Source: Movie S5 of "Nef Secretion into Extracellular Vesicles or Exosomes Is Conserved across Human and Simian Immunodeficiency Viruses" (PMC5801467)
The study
The authors ask whether Nef proteins of HIV and SIV are found in extracellular vesicles (EVs, small membrane vesicles released by cells), using transfected cultured cells and SIV-infected macaques.

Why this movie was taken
It is part of the physical characterisation of EV preparations. HEK-293 cells were transfected with GFP alone, the tag control for Nef-GFP. Culture supernatant was cleared by centrifugation and 0.22 µm filtration, and EVs were precipitated with PEG 8000, then diluted in PBS and recorded on a ZetaView nanoparticle tracking instrument. No cells are in view; the sample is a suspension of particles, in a single greyscale panel. Particle number is used for concentration and Brownian motion for diameter. Judging by file order, this control belongs with the mock (S4) and SIV Nef-GFP (S6) movies; S2 has the same caption. Whether scattered light or fluorescence was recorded, the frame interval and the scale are not stated.

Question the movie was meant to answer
How many particles are in the EV preparation from GFP-transfected cells, and how do they move, as a basis for estimating concentration and size?

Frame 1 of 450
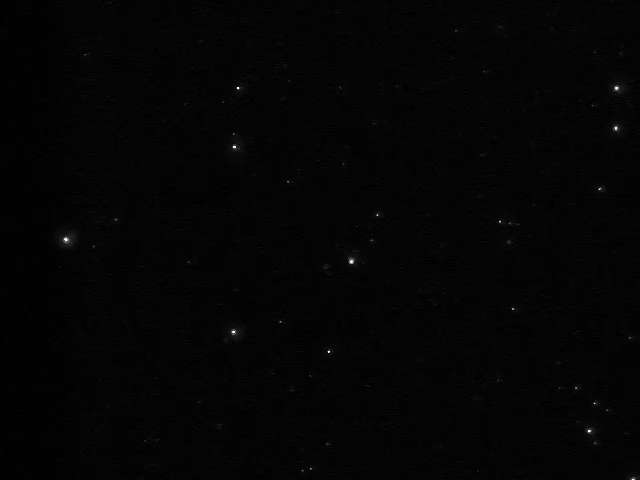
HEK-293 cells shed extracellular vesicles in two main ways, known from other work: multivesicular endosomes fuse with the plasma membrane and release exosomes, and the plasma membrane itself buds off microvesicles. Both enclose some cytosol, so cells expressing GFP alone could load a little of it passively; this makes them the control for anything Nef adds to Nef-GFP. Here the vesicles are already separated from their cells and suspended in PBS, where water molecules buffet them. Smaller particles diffuse faster, so tracking their steps will give hydrodynamic diameter, and counting them in a known volume gives concentration.

At the start the suspension is sparse and mixed: roughly ten bright, well-separated particles lie among several dozen fainter ones. If the signal is scattered light, it climbs so steeply with size that the bright few are probably larger vesicles or clumps, and the faint majority smaller ones, although distance from the focal plane also dims or blurs a particle. Filtration at 0.22 µm came before PEG precipitation, so clumps could have formed afterwards, and PEG can also bring down protein aggregates and lipoproteins. Not every spot need be a vesicle, none can be called GFP-positive, and one frame cannot yet show diffusion.

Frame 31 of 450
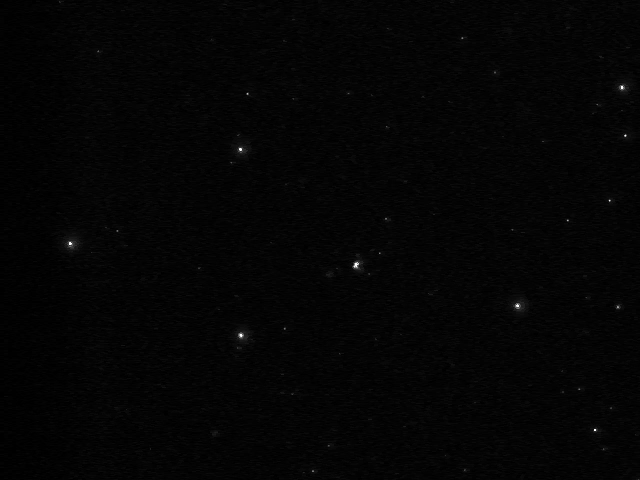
The suspension is drifting slowly as a whole, with Brownian motion on top. Nearly all the particles I can follow shift toward the same side and most also sink, which points to residual flow or convection; vesicles have no motor of their own. The flow is uneven: upper particles move sideways about twice as far as the lower ones, which a stage shift could not do. Around that shared path they scatter: the brightest ones keep roughly the same spacing, while several fainter ones wander further from it, some markedly downward. That fits smaller particles diffusing faster, but only after the sheared drift is subtracted, or diffusion would be overestimated and diameter underestimated.

Particles also move in depth. One right of centre turns from a modest point into one of the brightest, one below the central particle fades away, and new faint ones appear at the right, so the count is a snapshot of an exchanging volume. This weakens brightness as a guide to size. The central particle grows brighter and irregular, perhaps a tumbling clump or two particles overlapping in projection; fusion cannot be inferred.

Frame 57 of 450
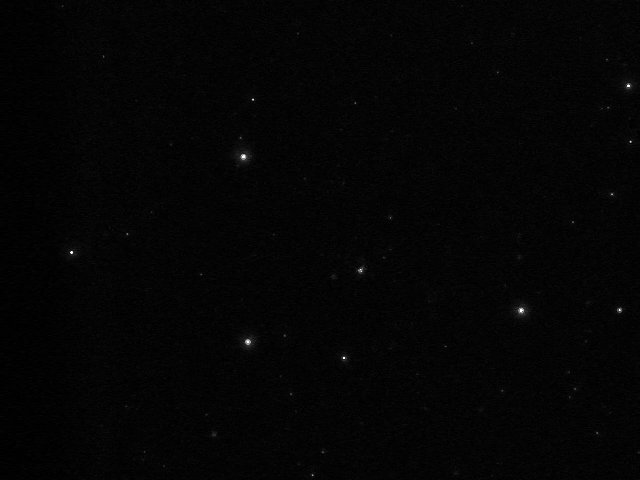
The particles keep drifting sideways and downward, while each adds its own thermal wandering. The flow is clearly sheared: upper particles move well to the side, while those near the bottom hardly do. Among the bright ones, one near the right edge ends up higher, and some faint ones stray further. Scatter remaining after this uneven motion is removed is what carries size information; a downward drift alone does not show settling, since flow or convection would do the same.

The central particle changes from irregular to compact, two-lobed and compact again, then ends dimmer, yet its parts never separate. It also jitters less than the other particles I can follow, though many are just as bright. Slow diffusion, flicker and changing outline together favour one large tumbling clump over chance overlap of two independent vesicles, though interference of scattered light could add to the flicker. Its diffuse neighbour stays close, probably an ordinary particle out of focus.

Exchange in depth continues both ways: a barely detectable particle below centre becomes distinct, while a bright one at lower right nearly fades. Neither reports release or loss of a vesicle; both make a single-frame count depend on which particles are in focus.

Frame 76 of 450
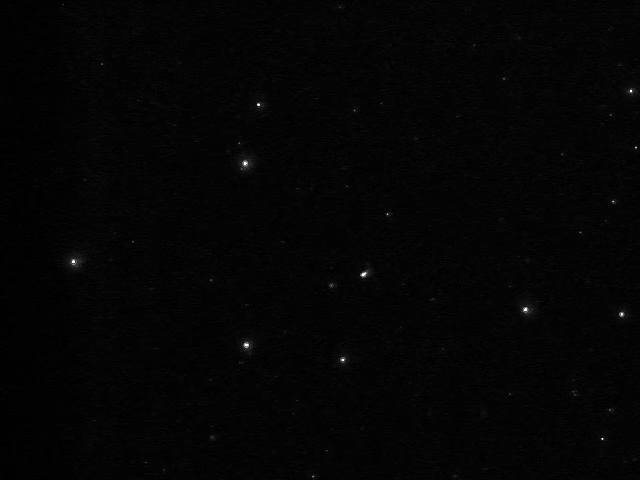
The suspension keeps drifting down and slightly sideways, but thermal motion now clearly separates even the bright particles. The one at far left moves furthest down, the one right of centre shifts sideways with almost no descent, and the two lower ones lag behind the group. My earlier remark that the brightest hold almost the same spacing therefore held only briefly; brightness does not guarantee slow diffusion, although uneven flow could add to these differences. A faint particle above centre even moves against the drift, as a small, fast diffuser could.

The central particle stays in one piece, dimming, then brightening and ending elongated. This further supports a tumbling clump or irregular particle, without showing how it is built.

The far-left particle brightens and gains a halo, while the one right of centre peaks early and then dims. Focus changes probably explain both. A faint particle beside the lower-left bright one disappears and one at lower right sharpens, so only tracks long enough to average many steps can yield reliable diameters.

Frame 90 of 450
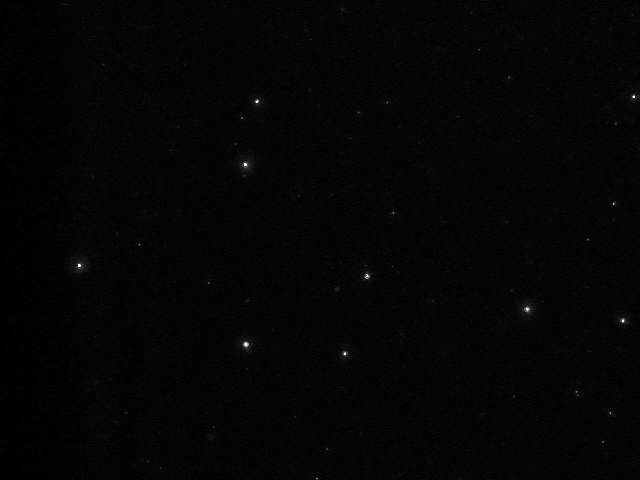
The shared flow has weakened, so thermal motion makes up more of what each particle does. A slight sideways drift persists in most of them, but the downward part is no longer common: the two particles near the right edge descend, the one below centre climbs steadily, and the lower-left one hardly moves. Settling under gravity would not reverse like this, so the earlier descent was more likely flow plus chance steps.

A faint particle beside the bright upper-left one moves clear of its halo, then stays nearby, as a separate small particle could. The central particle behaves differently: it dims, becomes two-lobed and ends compact without splitting, again favouring a tumbling clump. A faint spot now just above it may be a neighbour entering focus and is not evidence of a shed piece.

The sharp lower-right particle fades, probably by leaving focus, while one at the right edge probably drifts out of view. Neither changes the preparation's true concentration.

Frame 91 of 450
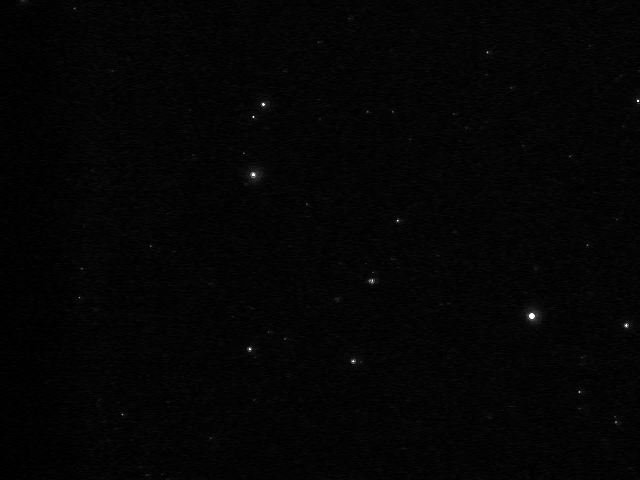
The whole suspension jumps sideways and downward between these two consecutive frames, far more abruptly than its earlier slow drift, and the particles also rearrange. A pure stage shift would keep their spacing, but the faint particle below the uppermost left bright one moves almost purely sideways, and the diffuse neighbour of the central particle almost purely down. Upper particles go further sideways than lower ones, as in the slow drift before. Both the drift and the scatter match roughly thirty ordinary frames of motion, so the recording has skipped here. The mock and SIV Nef-GFP recordings, and the other GFP one, jump at this same frame, which a chance surge of flow in one sample would not do. Counted as an ordinary frame interval, this step would exaggerate diffusion and make vesicles seem too small.

Brightness changes just as sharply. The right-hand bright particle flares, the lower-left one dims, and the far-left one collapses, leaving only a faint point about where the shared shift would carry it. Movement relative to focus during the gap probably explains this, since loss or rupture cannot be shown. The central particle stays whole but dimmer.

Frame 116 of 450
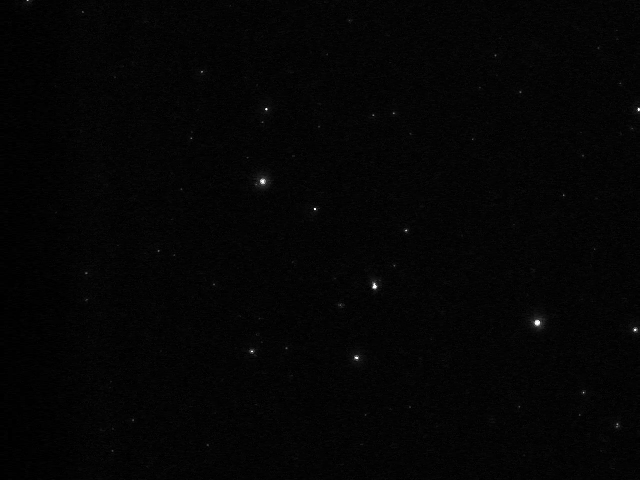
The suspension returns to slow, gradual drift, sideways and downward, with no second jump, as expected if the abrupt step at frame 91 was a break in the recording. Around the shared path the particles again disperse: the lower-left bright one hardly moves, the one below centre climbs slightly, and the larger left-hand one travels well beyond the uppermost left one.

The central particle gives its best evidence yet of tumbling: its long axis lies roughly upright, then sideways, then upright again, while it brightens and dims from one frame to the next without splitting. Rotational diffusion of a nonspherical clump would do this; tracking would then return the diameter of an equivalent sphere, not of its component vesicles.

A particle between the larger left-hand one and centre sharpens and stays sharp, a new one appears near the upper left, and no bright particle returns at far left. Exchange through the illuminated or focal depth probably explains all three.

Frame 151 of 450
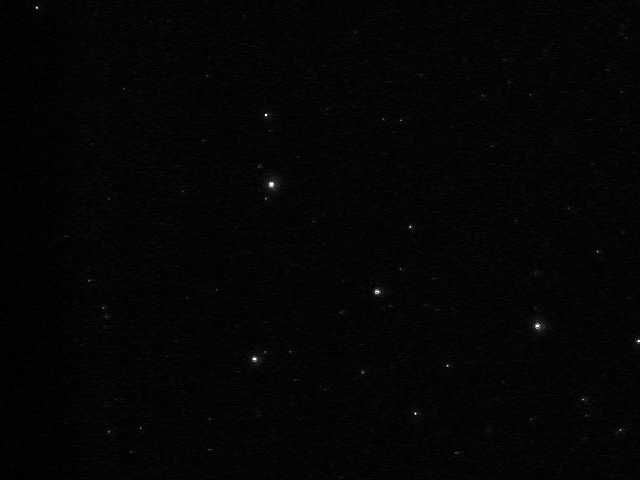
The suspension keeps drifting gently, while diffusion and depth exchange reshuffle which particles are detected. The right-hand bright particle barely moves and the upper-left one descends almost straight, whereas the one above and to the right of centre rises against the general descent. A faint companion beside the large left-hand particle works clear of its halo, as an independent small diffuser could.

The particle below centre dims, nearly disappears, then partly returns, so its disappearance was not destruction. Meanwhile the lower-left one brightens and stays bright. Opposite changes at the same time argue against a change in overall illumination and fit movement through focus. Two points sharpen at lower right, while the one between the large left-hand particle and centre fades, so turnover continues without showing a change in concentration.

The central particle still does not split. Several bright particles now share a similar internal division, so a two-lobed look alone is weak evidence. What sets the central one apart is that it stays more elongated, flickers faster and diffuses far more slowly than the others, as a large, uneven, tumbling clump would.

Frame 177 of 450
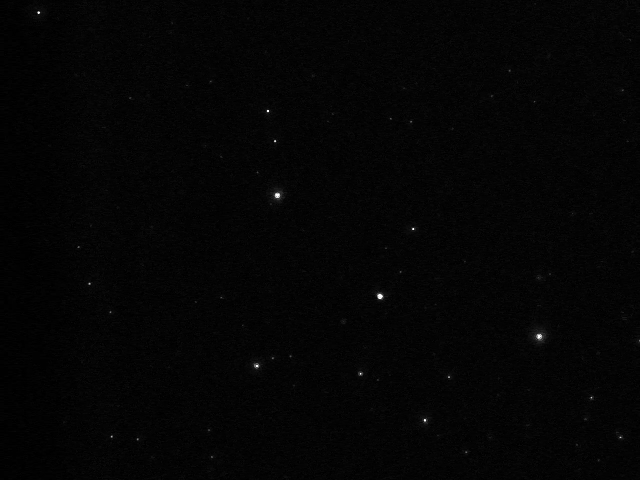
The suspension keeps sinking gently as a group, with diffusion spreading the individual paths. The large left-hand particle and the right-hand bright one descend clearly, the one below centre barely does, and the upper-left one rises slightly. Such differences between neighbours fit Brownian steps on a weak shared flow, and upper particles again shift sideways more than lower ones, so uneven flow contributes.

The central particle dims as it stretches sideways, brightens into a compact form, elongates again and ends round, while the other bright particles stay roughly round. That again fits a tumbling, nonspherical clump; interference within it could add to the flicker. It sinks no faster than its much more mobile neighbours, so the shared descent looks like flow and not settling, which would carry a large clump down first.

Particles also keep crossing the detection depth. The one between the large left-hand particle and centre flashes back briefly, then disappears; a faint one below the upper-left particle sharpens; and the lower-left one dims after a bright spell. The small companion of the large left-hand particle fades close to its halo, so it may be hidden or out of focus; fusion is not shown.

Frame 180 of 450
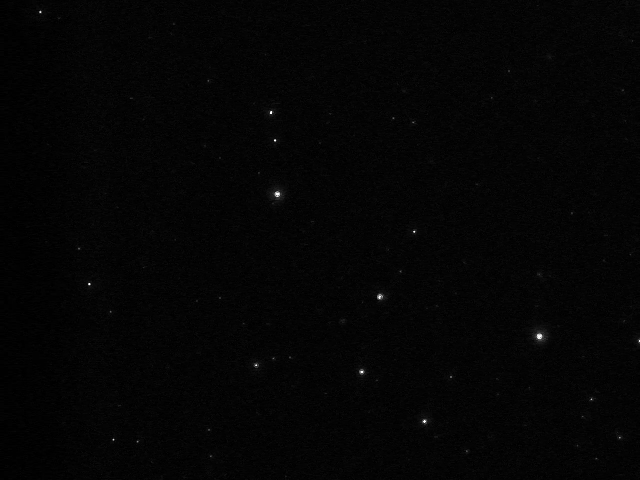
Over this very short interval thermal motion dominates, because three frames are too few for the slow drift to build up; this does not show that the flow has stopped. The particle above and right of centre moves down while the one below centre rises, and the uppermost left one shifts sideways. The large left-hand, central and right-hand bright particles hardly move. Some weaker particles appear to step further, but a few steps, located less precisely when a particle is faint, cannot size any of them.

The central particle changes from compact to irregular, then to a slanting two-lobed form, and ends compact and dimmer, all while staying in place. Fast changes in outline without displacement are what rotation of a large nonspherical clump would give, though interference could add to the dimming.

The particle below centre brightens as the lower-left one dims, and the far-left one brightens too, probably through movements in depth. A faint spot persists beside the large left-hand particle's halo, possibly its earlier companion, which weakens any case for fusion.

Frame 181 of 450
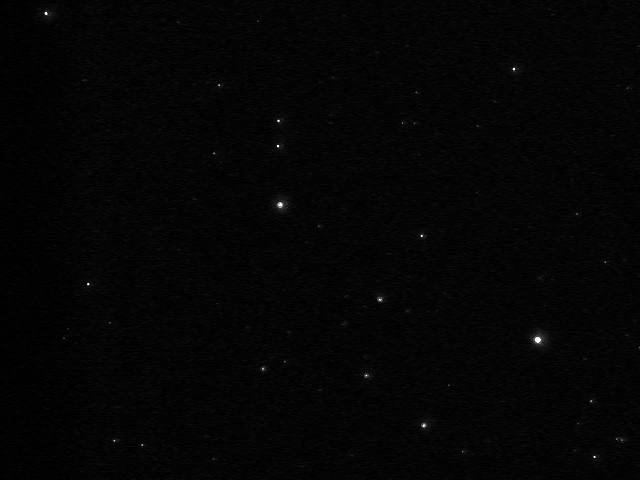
The suspension has diffused and drifted for longer than one ordinary frame step. Over frames 177 to 180 the bright particles barely moved, yet here most jump downward and many also sideways. The jump comes exactly 90 frames after the one at frame 91, and vesicles or flow would not be expected to keep to such a count; the companion recordings of other EV preparations break at the same frame too. The movie is therefore recorded segments joined together, and this gap amounts to roughly 20 to 25 frames of ordinary motion.

The particles do not move as a rigid set, as they would in a stage shift. The large left-hand one drops furthest, the uppermost left one moves diagonally, the central and right-hand ones descend only slightly, and the far-left one hardly moves. Upper particles again go further sideways than lower ones. Tracks should be broken at this join, or the calculated diameters will be too small.

A faint particle at upper right and another at lower right brighten, while the central one and the one below it dim, consistent with depth exchange during the gap.

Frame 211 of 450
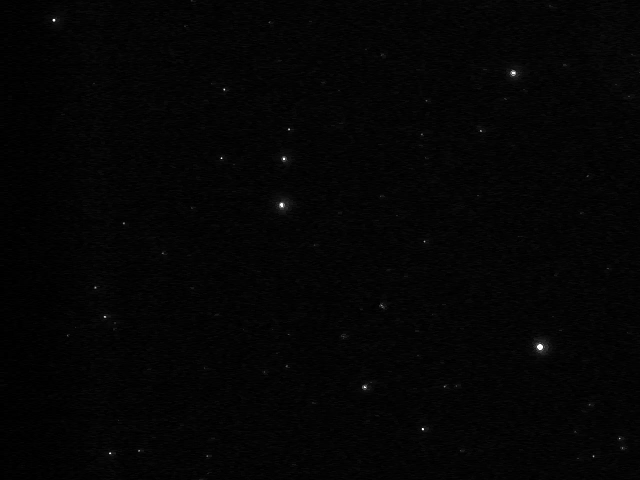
After the join, the suspension drifts gradually again, with no further jump, and its shear has changed form: the lower particles no longer follow the upper ones sideways. Several upper-left particles move sideways in the same direction as they descend, whereas several near the bottom descend with a slight opposite drift. Brownian steps of separate particles should be independent, so this shared local motion supports a flow gradient. The large left-hand particle hardly descends while the one just above it sinks toward it, so diffusion or depth-dependent flow still separates neighbours. Subtracting one average drift would therefore leave flow in the size estimate.

The central particle flares into a compact spot, then fades to a faint, irregular one, while the right-hand bright particle stays bright. Focus change or tumbling could explain this, but not a change in illumination. The upper-right particle brightens and gains a halo, the lower-left one nearly fades, and a new point sharpens at far left: exchange in depth continues, with no evidence of net gain or loss.

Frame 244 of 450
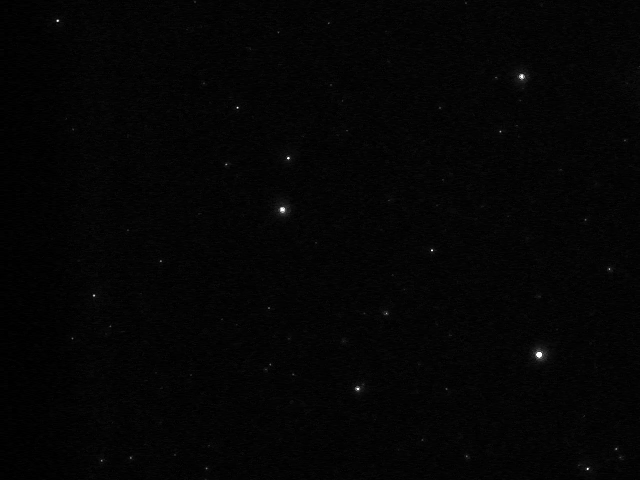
The suspension still moves as a sheared fluid with diffusion on top, and the gradient is at its clearest so far. Nearly all the particles descend, but most in the upper part move toward the right, those between less so, and most near the bottom move left. A stage shift could not produce opposite motions, and independent Brownian steps are unlikely to; convection or residual flow in the cell probably does, and laser heating is known to drive convection in this kind of measurement (PMC8478152). A single average drift would leave part of this flow in the diffusion estimate and bias diameters downward.

The large left-hand particle and the one above it begin to separate again, so their earlier approach was not clumping; they were never close enough to touch. One of the faintest upper-right particles travels over twice as far sideways as its bright neighbour, consistent with faster diffusion or flow at another depth.

The right-hand bright particle dims and recovers, while one near the bottom fades as another in the lower-right corner brightens, continuing exchange in depth. The central particle stays faint and unsplit, yet still jitters the least, so its low mobility does not depend on how bright it looks.

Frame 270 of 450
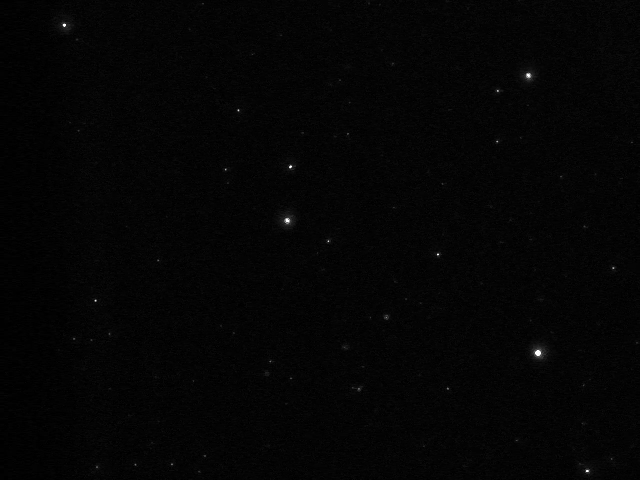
The suspension still drifts on a sheared flow, with individual particles departing from it. Left-hand and upper-middle particles mostly descend, while several bright right-hand ones stay level or rise slightly. On average the upper particles still move right and the lower ones slightly left, a weaker contrast than just before but the same pattern. Chance steps and flow that differs with depth probably account for the exceptions. Two fainter particles near the upper-right bright one descend while it does not, as faster diffusion or a different depth would allow.

The bright particle near the bottom dims rapidly midway and ends faint, while the upper-left one brightens late and gains a halo. Opposite changes again favour depth exchange over loss. The central particle briefly sharpens, then ends as a small disc like two dim neighbours. Defocus could produce all three discs, so the shape here says nothing about tumbling either way.

No jump interrupts this interval; a 90-frame segment pattern would put the next join immediately after this frame.

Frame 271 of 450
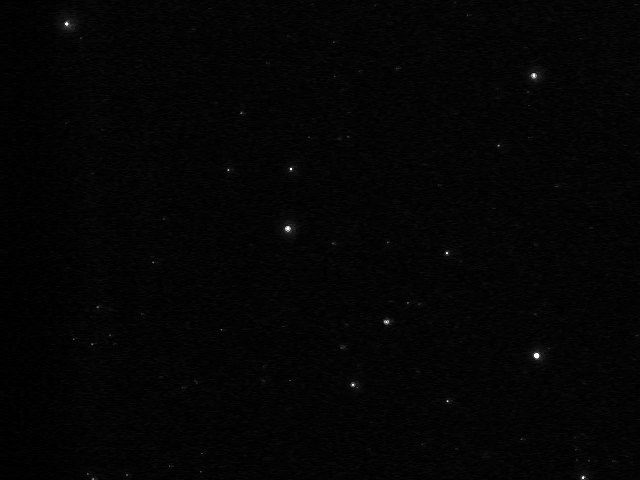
The suspension has again drifted and diffused for longer than one frame step, exactly 90 frames after the last jump and where I predicted the next join. Three jumps with this spacing make recorded segments with unrecorded time between them the best explanation. Most bright particles can still be matched and the step equals about twenty ordinary frames of motion, so the gap was short and the same volume was viewed.

The particles move unequally: the large left-hand one drops almost straight down, one right of centre moves mainly sideways, and the right-hand bright one barely moves. Most upper particles go right while several near the bottom go left, so the shear carried on through the gap beneath the thermal motion.

The central particle changes from a dim disc to a brighter two-lobed spot, and the one below it that had faded brightens again, probably as both move relative to focus. The latter's return, if the match is right, argues against vesicle loss.

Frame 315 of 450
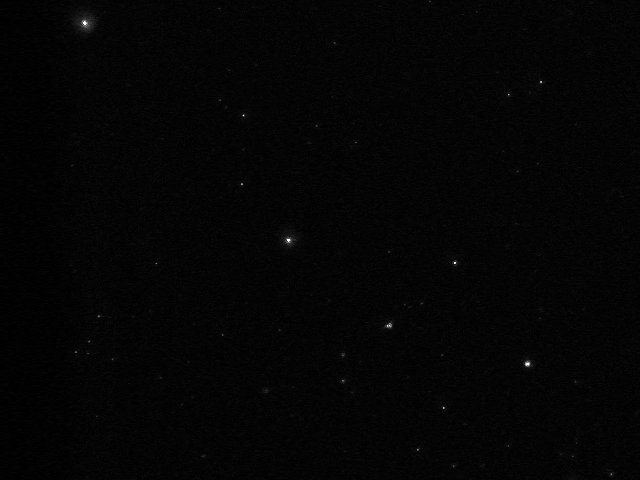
The suspension keeps drifting on a sheared flow, now with the lower particles clearly reversed. Nearly all the upper particles move rightward, the upper-left bright one furthest, while the right-hand bright one and the two lowest bright ones move left. Most also descend, but the one below centre rises slightly. A small particle above the large left-hand one travels diagonally much further than the one above it, so diffusion or flow at another depth still separates neighbours.

The central particle becomes elongated upright, then irregular and sideways, while other bright particles stay rounder. Defocus alone explains this poorly; together with its slow diffusion it fits a large tumbling clump, with interference a possible contributor.

The particle just above the large left-hand one fades gradually until lost, and the upper-right one shrinks to a faint point, probably as both drift out of focus. The large left-hand one dims sharply and recovers in place, and the right-hand one nearly disappears late in the interval but is bright again by its end. Brief dimming therefore need not mean loss, and brightness alone sizes vesicles poorly.

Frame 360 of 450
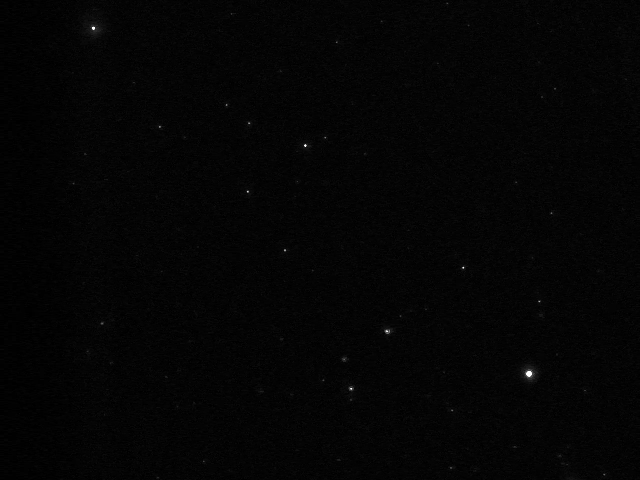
The particles cross the detection depth strongly here while the suspension sinks gently without a jump. The right-hand bright particle fades to a ring, vanishes, then reappears close to where it was lost and ends as the brightest of all. A chance replacement at that spot is unlikely in so sparse a field, so this was probably depth exchange, and loss or rupture need not be invoked. The particle left of centre that I have called large loses its halo and shrinks to a weak point, so that label rested on brightness and not on measured size. The steady upper-left particle argues against a change in illumination.

Upper particles still move rightward while the lower ones on average hardly do, so the shear persists, although two fairly bright ones below centre now edge rightward too. One near the upper right shifts further than most, by diffusion or local flow.

The central particle dims, then returns two-lobed. The right-hand one also showed an internal division and a ring as it faded, so optics can create such a look; the central one remains distinct mainly because it diffuses so slowly and flickers so fast.

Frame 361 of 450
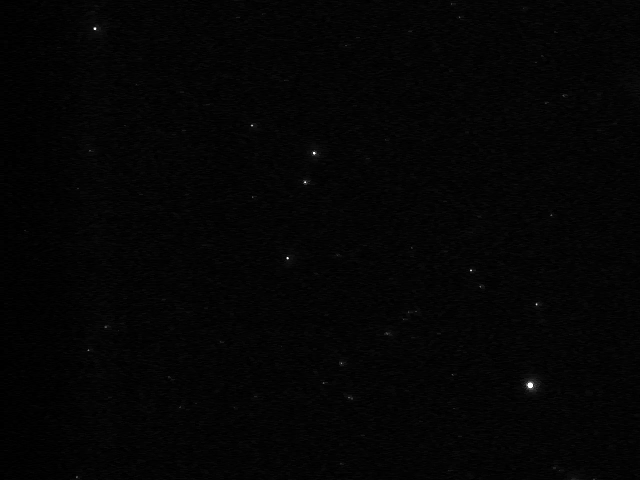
The suspension has drifted and diffused through another unrecorded gap: most particles jump downward together, again 90 frames after the previous jump and by about as much as 25 to 30 ordinary frames would carry them. This is the fourth evenly spaced join.

The steps are unequal. The upper-left particle hardly moves, one in the upper middle goes diagonally, and the brightest right-hand one drops furthest of the bright particles. Upper-middle particles go rightward while several lower ones edge left, so the shear continues beneath the thermal motion.

Depth exchange accounts for the brightness changes. A faint spot in the upper middle becomes a clear point and another appears right of centre, while the central two-lobed particle collapses to a blur and two upper-left points vanish or nearly so. Several faint spots look doubled sideways, probably an encoding effect at the join, so they should not be counted as extra vesicles or pairs.

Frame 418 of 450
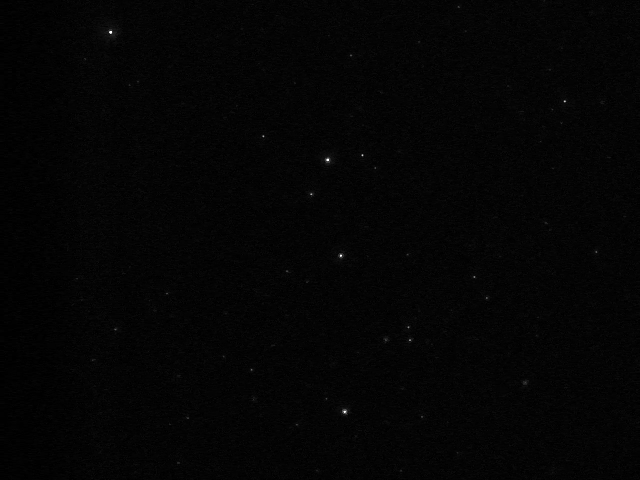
The suspension drifts slowly with diffusion on top, and its shear continues. Upper particles move rightward as they sink, while the central, right-hand and lowest bright ones edge left. The lowest also sinks, but the right-hand one rises slightly, so settling alone cannot explain the motion.

Depth exchange is again large: the dominant right-hand particle dims abruptly, nearly vanishes, then returns as a faint blur close by, arguing against loss. One in the upper middle fades and recovers almost in place as its lower neighbour brightens and later dims; the particle left of centre weakens while the one to its right sharpens. Common illumination cannot drive such opposite changes. With several bright particles now faint at once, fewer points are detected than in the earlier segments.

The central particle is briefly elongated upright, then fades unsplit, still the least mobile of those I can follow. Beside it, some closely spaced faint spots persist and change spacing, so I was too quick to assign all the apparent doubling to encoding: separate particles contribute there, and missing them would lower the count.

